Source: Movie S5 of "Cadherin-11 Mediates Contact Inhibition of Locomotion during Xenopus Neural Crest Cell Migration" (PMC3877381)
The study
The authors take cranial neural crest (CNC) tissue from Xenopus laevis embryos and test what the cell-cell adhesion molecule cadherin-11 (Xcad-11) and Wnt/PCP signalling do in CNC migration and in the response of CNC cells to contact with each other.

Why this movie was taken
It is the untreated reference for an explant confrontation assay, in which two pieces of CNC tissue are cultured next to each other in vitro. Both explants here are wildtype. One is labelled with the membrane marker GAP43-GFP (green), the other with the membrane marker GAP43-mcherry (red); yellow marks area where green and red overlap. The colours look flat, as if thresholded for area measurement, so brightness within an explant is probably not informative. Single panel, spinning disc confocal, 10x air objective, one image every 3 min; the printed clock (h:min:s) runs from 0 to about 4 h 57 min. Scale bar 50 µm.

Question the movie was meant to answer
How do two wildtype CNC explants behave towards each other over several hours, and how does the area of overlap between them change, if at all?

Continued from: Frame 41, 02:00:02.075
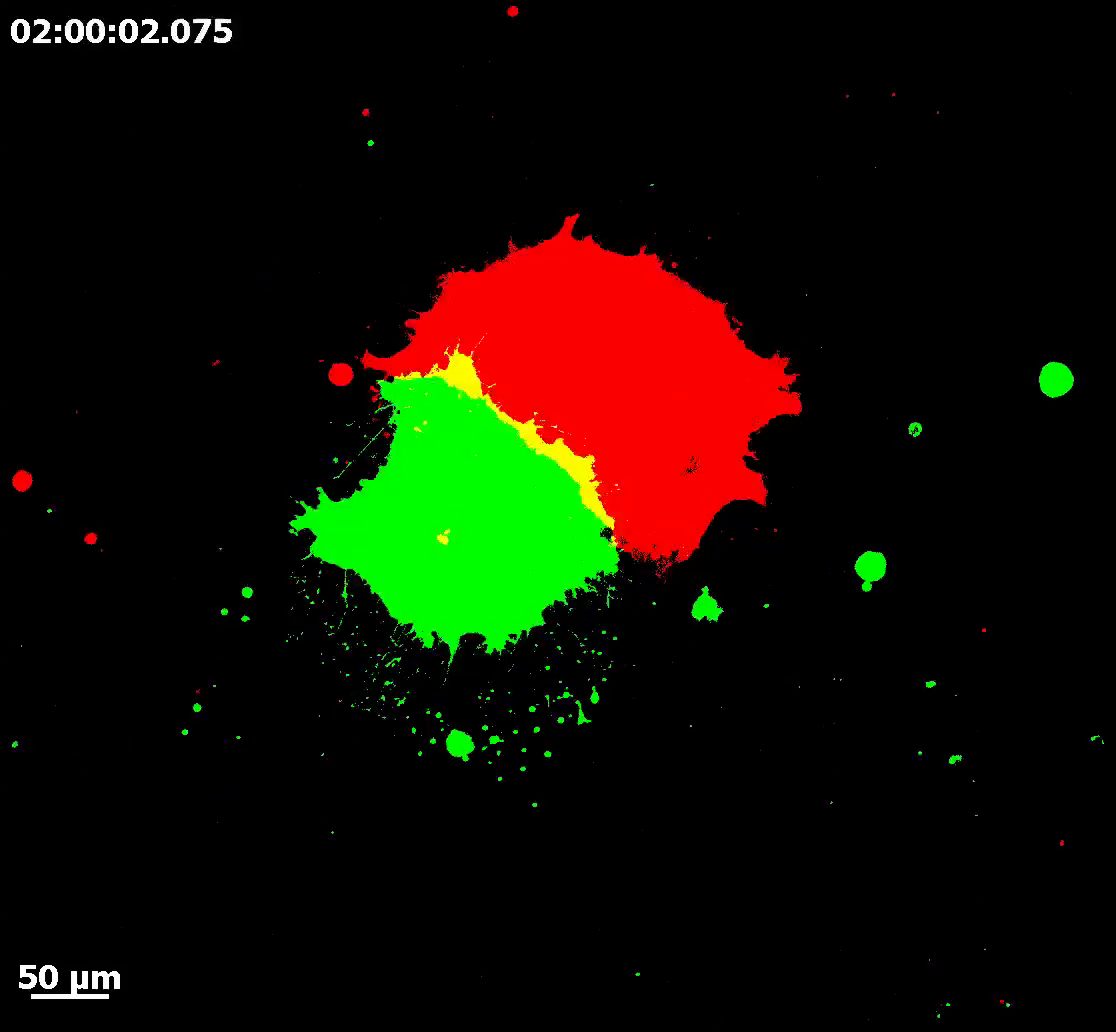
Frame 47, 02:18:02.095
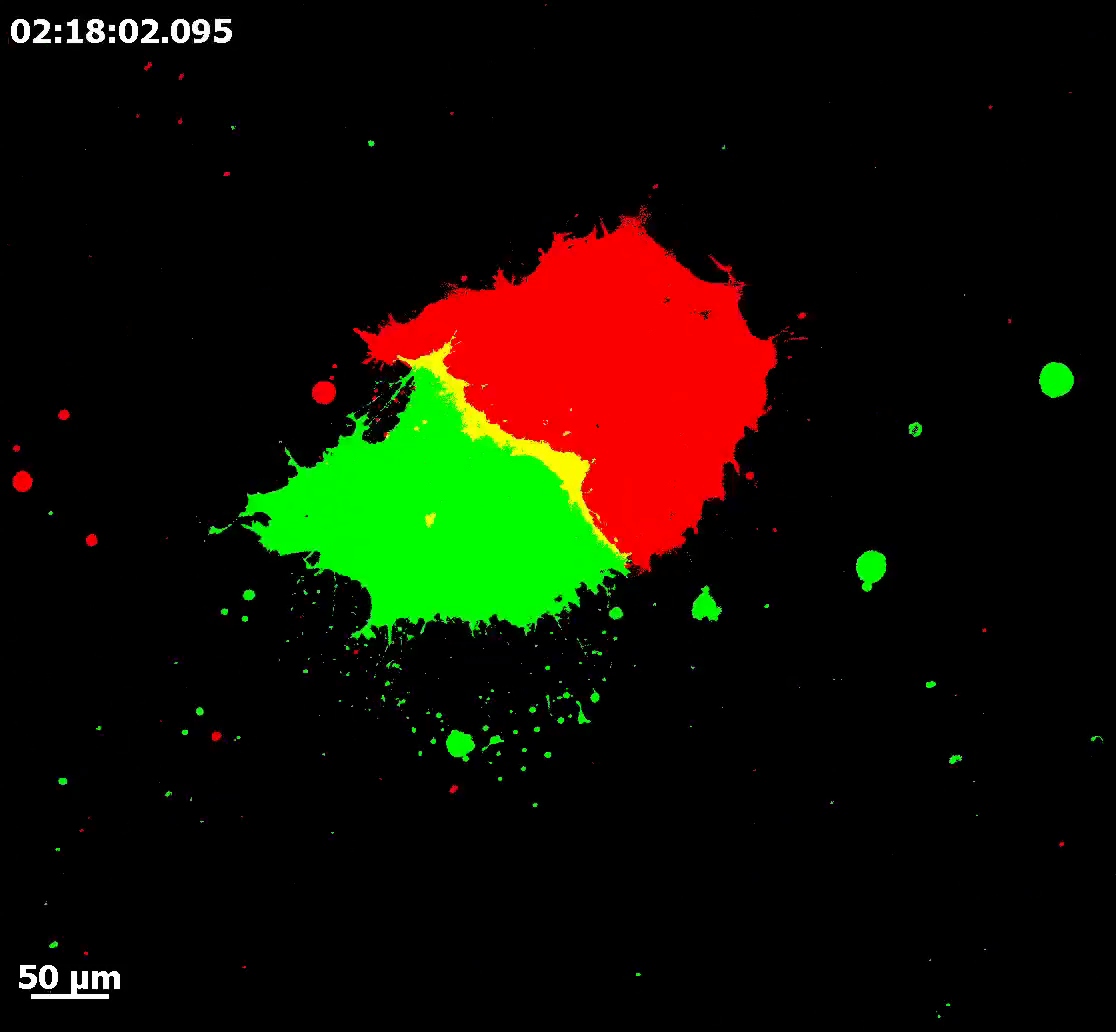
The GAP43-GFP sheet stops pushing its neighbour and polarises sideways, so its earlier advance was not sustained. Its outer flank sends a lobe about 35 µm into free space, tipped by filaments reaching roughly 50 µm, and its footprint stops shrinking. The interior double-labelled patch now drifts obliquely toward that flank at just under 1 µm/min, suggesting that cells behind the tip are moving too. Contact inhibition could favour this outward protrusion, but ordinary spreading would look similar.

Border cells keep their attachment. The contact lengthens about 15-20 µm between its ends as a GAP43-GFP corner extends along the shrinking GAP43-mcherry lobe. Mid-border retreats slightly toward the GAP43-GFP side, beside a bend where overlap stays roughly 15-20 µm deep throughout; this patch outlasts earlier intrusions, while the spiky wedge shrinks.

At the other end the GAP43-GFP shoulder narrows, leaving taut-looking strands. The GAP43-mcherry sheet redistributes rather than contracts: its outer flank withdraws roughly 15-35 µm, mostly after 2:12, leaving fragments, probably as adhesions release, yet its footprint is unchanged because other margins spread.

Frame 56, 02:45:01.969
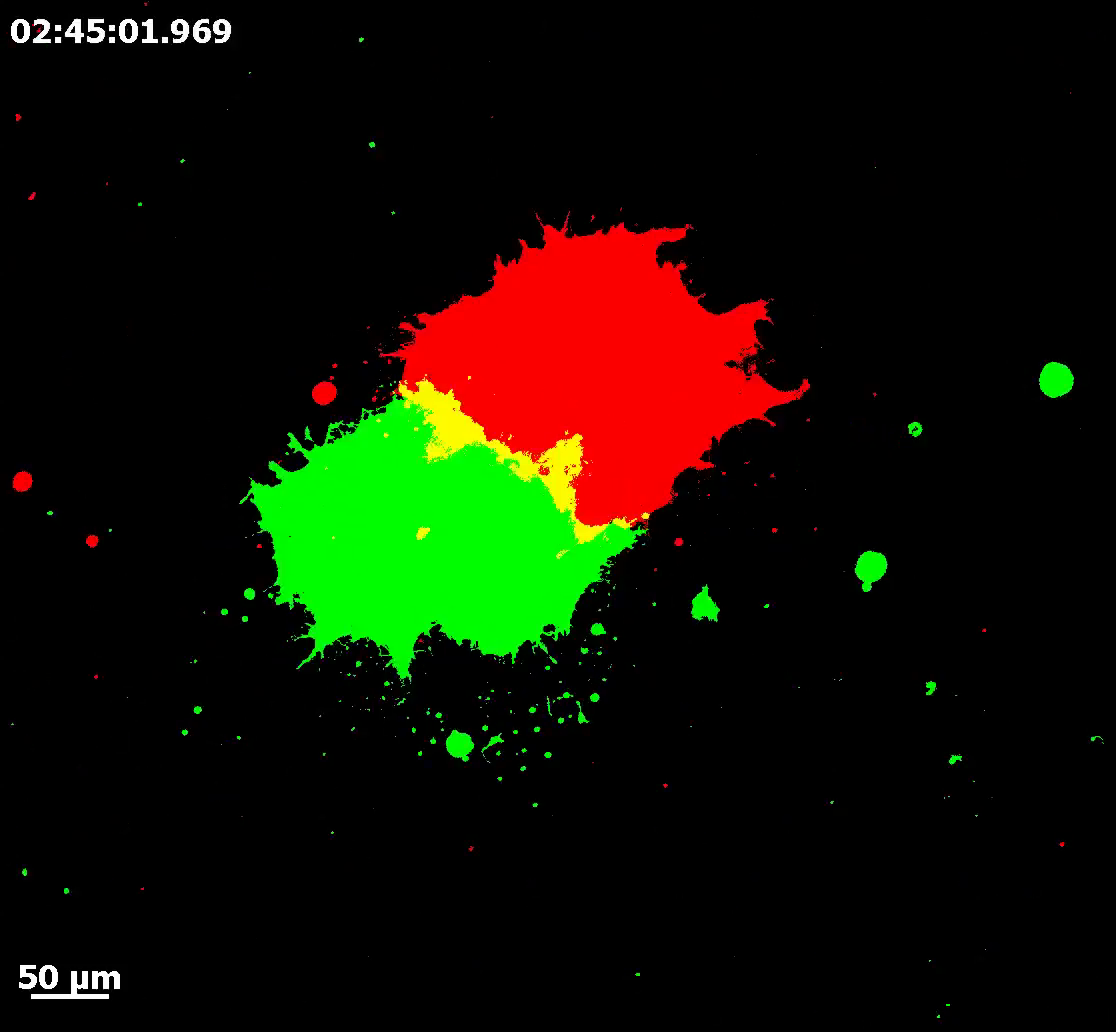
The border cells now extend further over or under one another, and in both directions: overlap area rises by about 40% to roughly 2,900 µm², some three times its value at 0:00, while the contact becomes shorter. From 2:24 a GAP43-mcherry tongue pushes into the GAP43-GFP sheet; it persists for about 20 min and merges into an end patch 25-30 µm deep. A second GAP43-mcherry intrusion appears near the opposite end at about 2:36 but is mostly gone by 2:45, so intrusions differ in how long they last. The GAP43-GFP patch at the bend also enlarges and reaches deeper into its neighbour. The ragged overlap edges suggest thin lamellae rather than whole invading cells. Contact inhibition probably still limits mixing, but it does not quickly clear all these protrusions.

At the far end of the border the GAP43-mcherry lobe thins, then withdraws about 35 µm by 2:45, leaving fragments, while a GAP43-GFP corner advances alongside. The contact becomes stepped and about 20 µm shorter end to end.

Away from it, GAP43-mcherry cells send out new points, and the GAP43-GFP rear spreads 20-40 µm back over fragment-strewn ground as its sideways lobe retracts. That lateral polarity was brief; outward spreading without separation fits contact inhibition opposed by adhesion.

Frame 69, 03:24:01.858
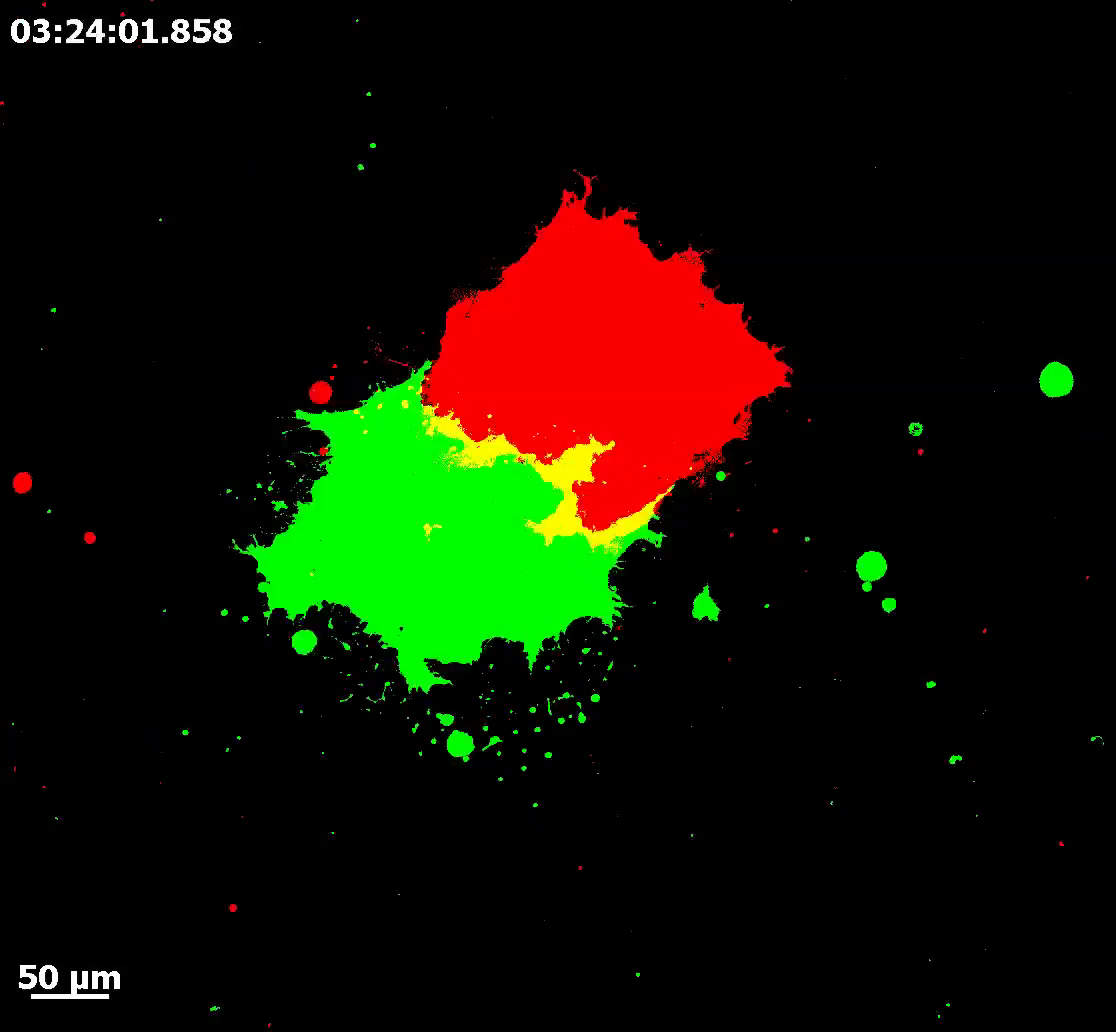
The border cells now clear one intrusion and keep another, so contact does not affect all overlaps alike. The GAP43-mcherry tongue that had persisted about 20 min at one end shrinks to a thin strip by 2:57. The GAP43-GFP patch at the bend, over an hour old, branches about 20 µm further into its neighbour, and from about 3:12 overlap also broadens beneath the GAP43-mcherry lobe. Overlap area dips by about a sixth by 2:51, climbs to nearly 3,500 µm² by 3:21, the largest so far, and drops within 3 min to about its 2:45 value, so overlap is turned over as well as redistributed. Lasting adhesion may stabilise the bend, or lamellae may simply slide over one another.

The GAP43-mcherry sheet extends a blunt apex about 30-35 µm directly away from the contact as its flank beside the border withdraws 15-25 µm after 3:12. Contact inhibition would favour this polarity, but its attached side stays put, so the sheet stretches rather than leaves.

The GAP43-GFP interior patch shifts under 10 µm, showing stalled translocation. One outer point grows until 3:12, then retracts over 30 µm by 3:24, leaving strands, again probably released adhesions under tension.

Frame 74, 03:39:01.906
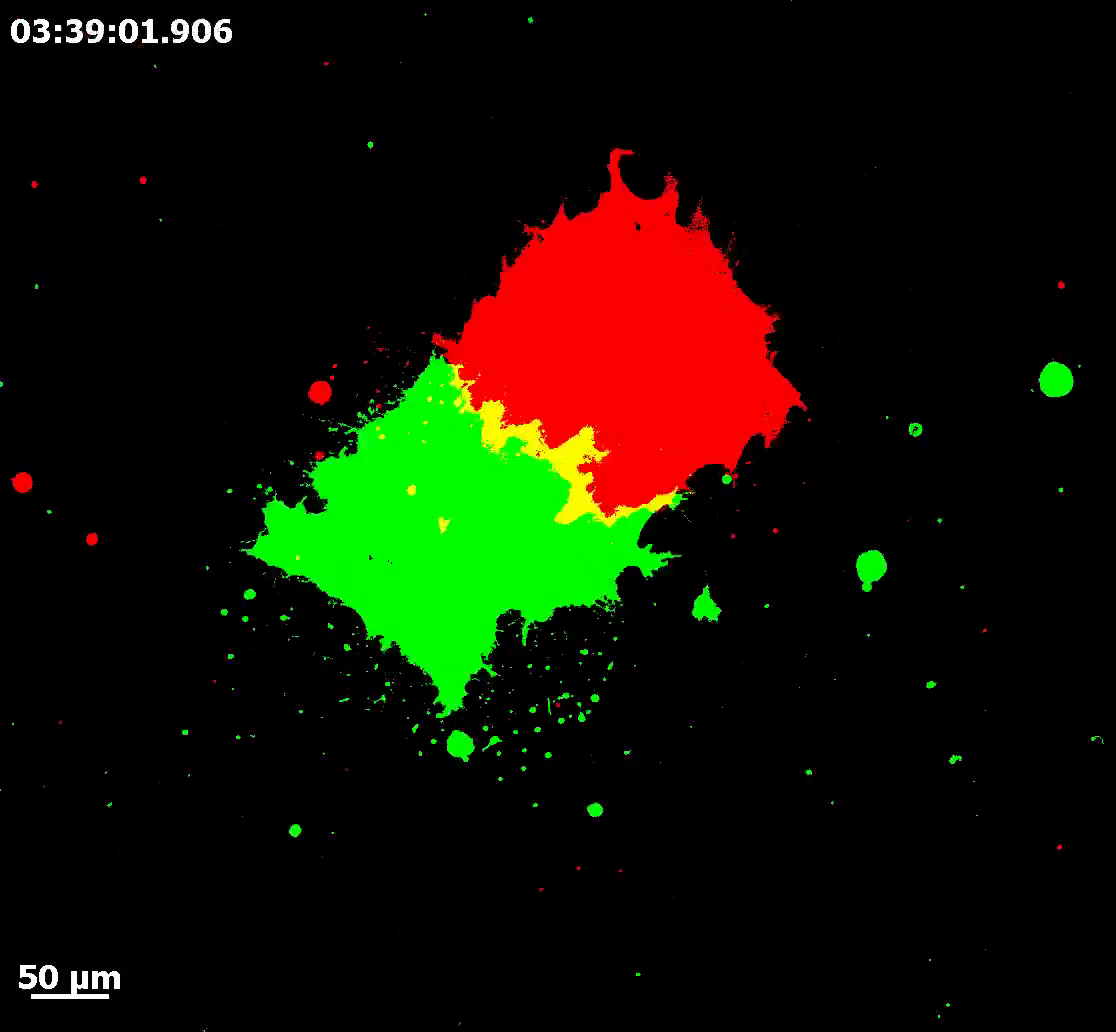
The GAP43-GFP sheet remodels between a few anchored points without shrinking overall, while its border cells stay joined to their neighbours. Parts of its shoulder beside the contact and of its rear withdraw about 20-35 µm, leaving fresh strands and fragments. At the same time a rear lobe that had begun to form before 3:24 lengthens and tapers, and the outer flank draws out a point near where earlier ones retracted. Small holes open within the sheet by 3:30 and are nearly closed by 3:39, probably cells briefly parting under tension, although thresholding could exaggerate thin spots.

The border keeps its end-to-end length of about 170-175 µm while the cells withdraw overlap and then partly restore it: its area falls by about a quarter by 3:33 and recovers about half of that by 3:39. Beneath the GAP43-mcherry lobe the newly broadened overlap thins to a narrow strip, and the lower arm of the bend patch withdraws roughly 15-20 µm, while its core persists and overlap spreads along the opposite end. Local retraction on contact or lamellar sliding could explain this.

The GAP43-mcherry sheet broadens its outer edge away from the contact and sends out new points, while its flank beside the border draws in. Its outward polarity therefore persists, still without separation.

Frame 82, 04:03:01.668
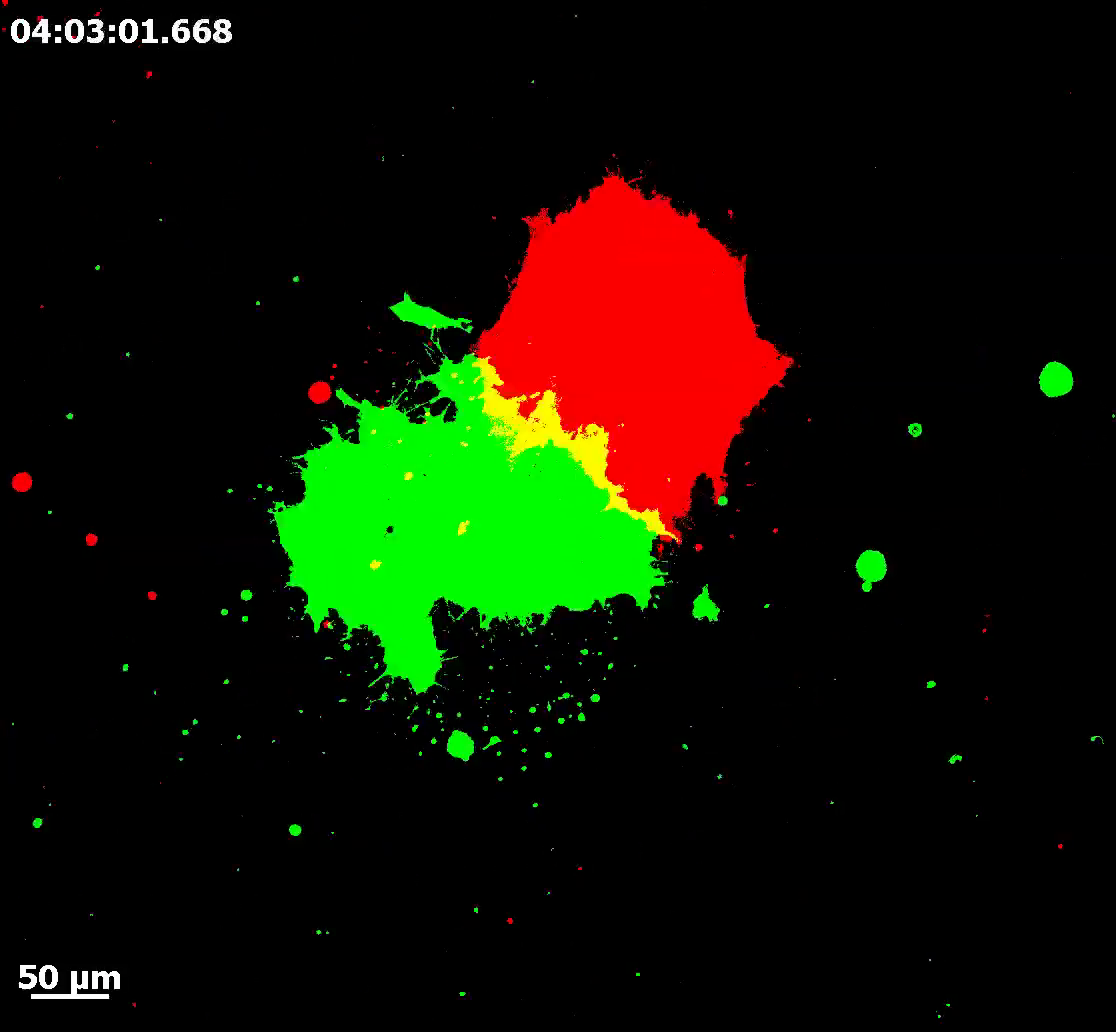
The GAP43-GFP sheet sheds what is probably its first migratory single cell, while the main border stays joined. By 3:48 the corner beside the contact has sharpened, and at 3:51 an elongated cell lies along the GAP43-mcherry flank, bridged to it by protrusions. That bridge is lost by 3:54, and by 4:00 the cell has swung its long axis away from the neighbour and trails fine strands to its own sheet. Contact inhibition could produce this sequence, but release of adhesions under tension could too; one cell cannot decide between them.

Along the border, contact remains about 170 µm end to end. The bend straightens as its lower arm disappears, while overlap near the departing cell deepens to roughly 25-30 µm, so adhesion or lamellar sliding still sustains overlap.

The GAP43-mcherry sheet loses its hooked apex and both flanks draw in, so its outward polarity was not sustained. The GAP43-GFP sheet retracts its outer point and fills in beside its rear lobe.

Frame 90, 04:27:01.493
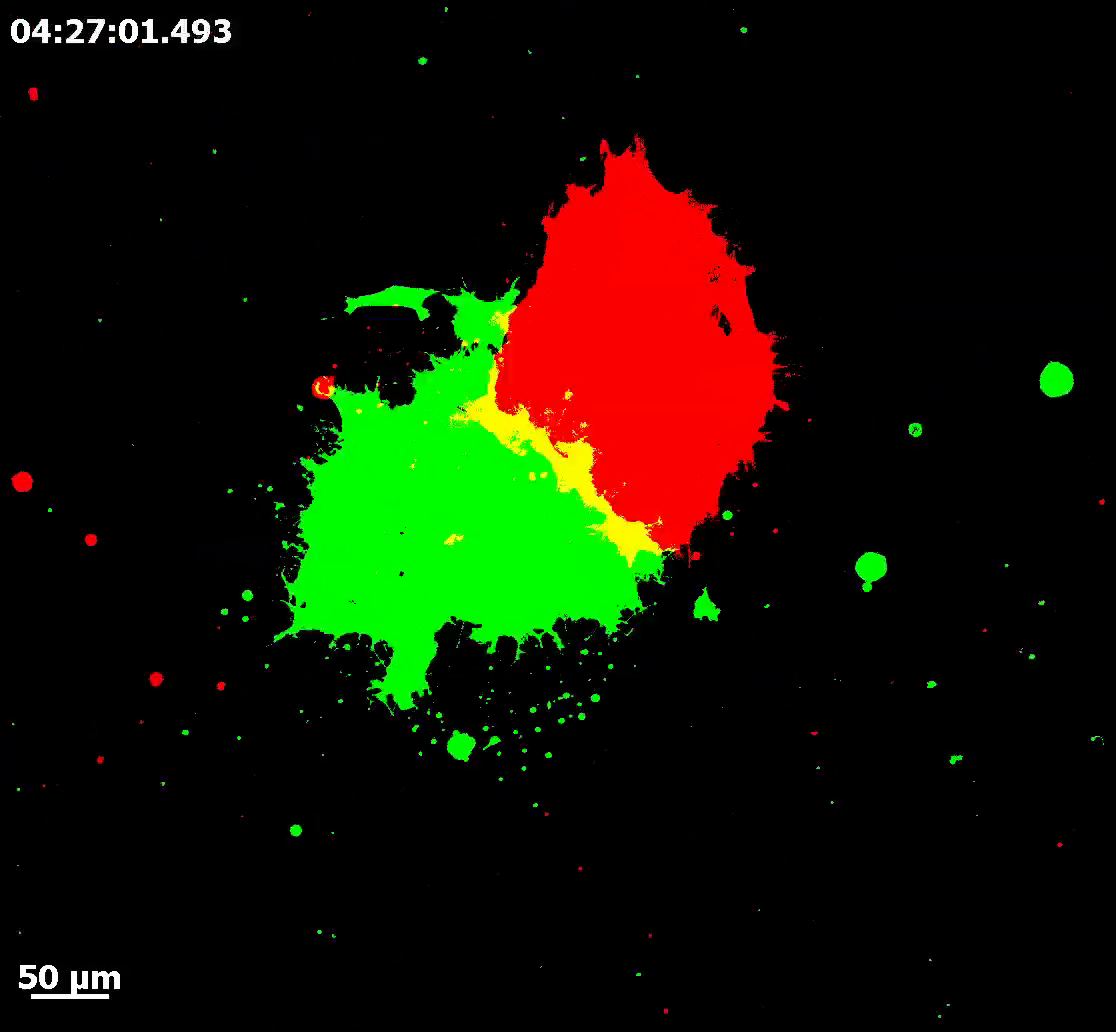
The GAP43-GFP sheet sends a second front out behind its probable first single cell. The cell's trailing process leaves the contact corner by 4:12, and the cell then elongates outward, moving only about 25 µm overall. Meanwhile the corner advances about 40 µm along the GAP43-mcherry flank, and by 4:27 thin processes appear to link it to the cell, so the earlier detachment did not become dispersal. Adhesion or mutual attraction could restore the link; chance probing could too. The follower's advance along its neighbour shows that contact does not halt forward movement here.

The new flank contact lengthens the border to roughly 190 µm. The mid-border shifts about 10 µm toward the GAP43-GFP side, while overlap thins near the departing cell and forms a patch about 25 µm deep at the opposite end, redistributed once more.

The GAP43-mcherry apex re-extends about 20 µm away from the contact, so its outward polarity recurs. Slits open inside its far flank from about 4:15, probably cells parting under tension.

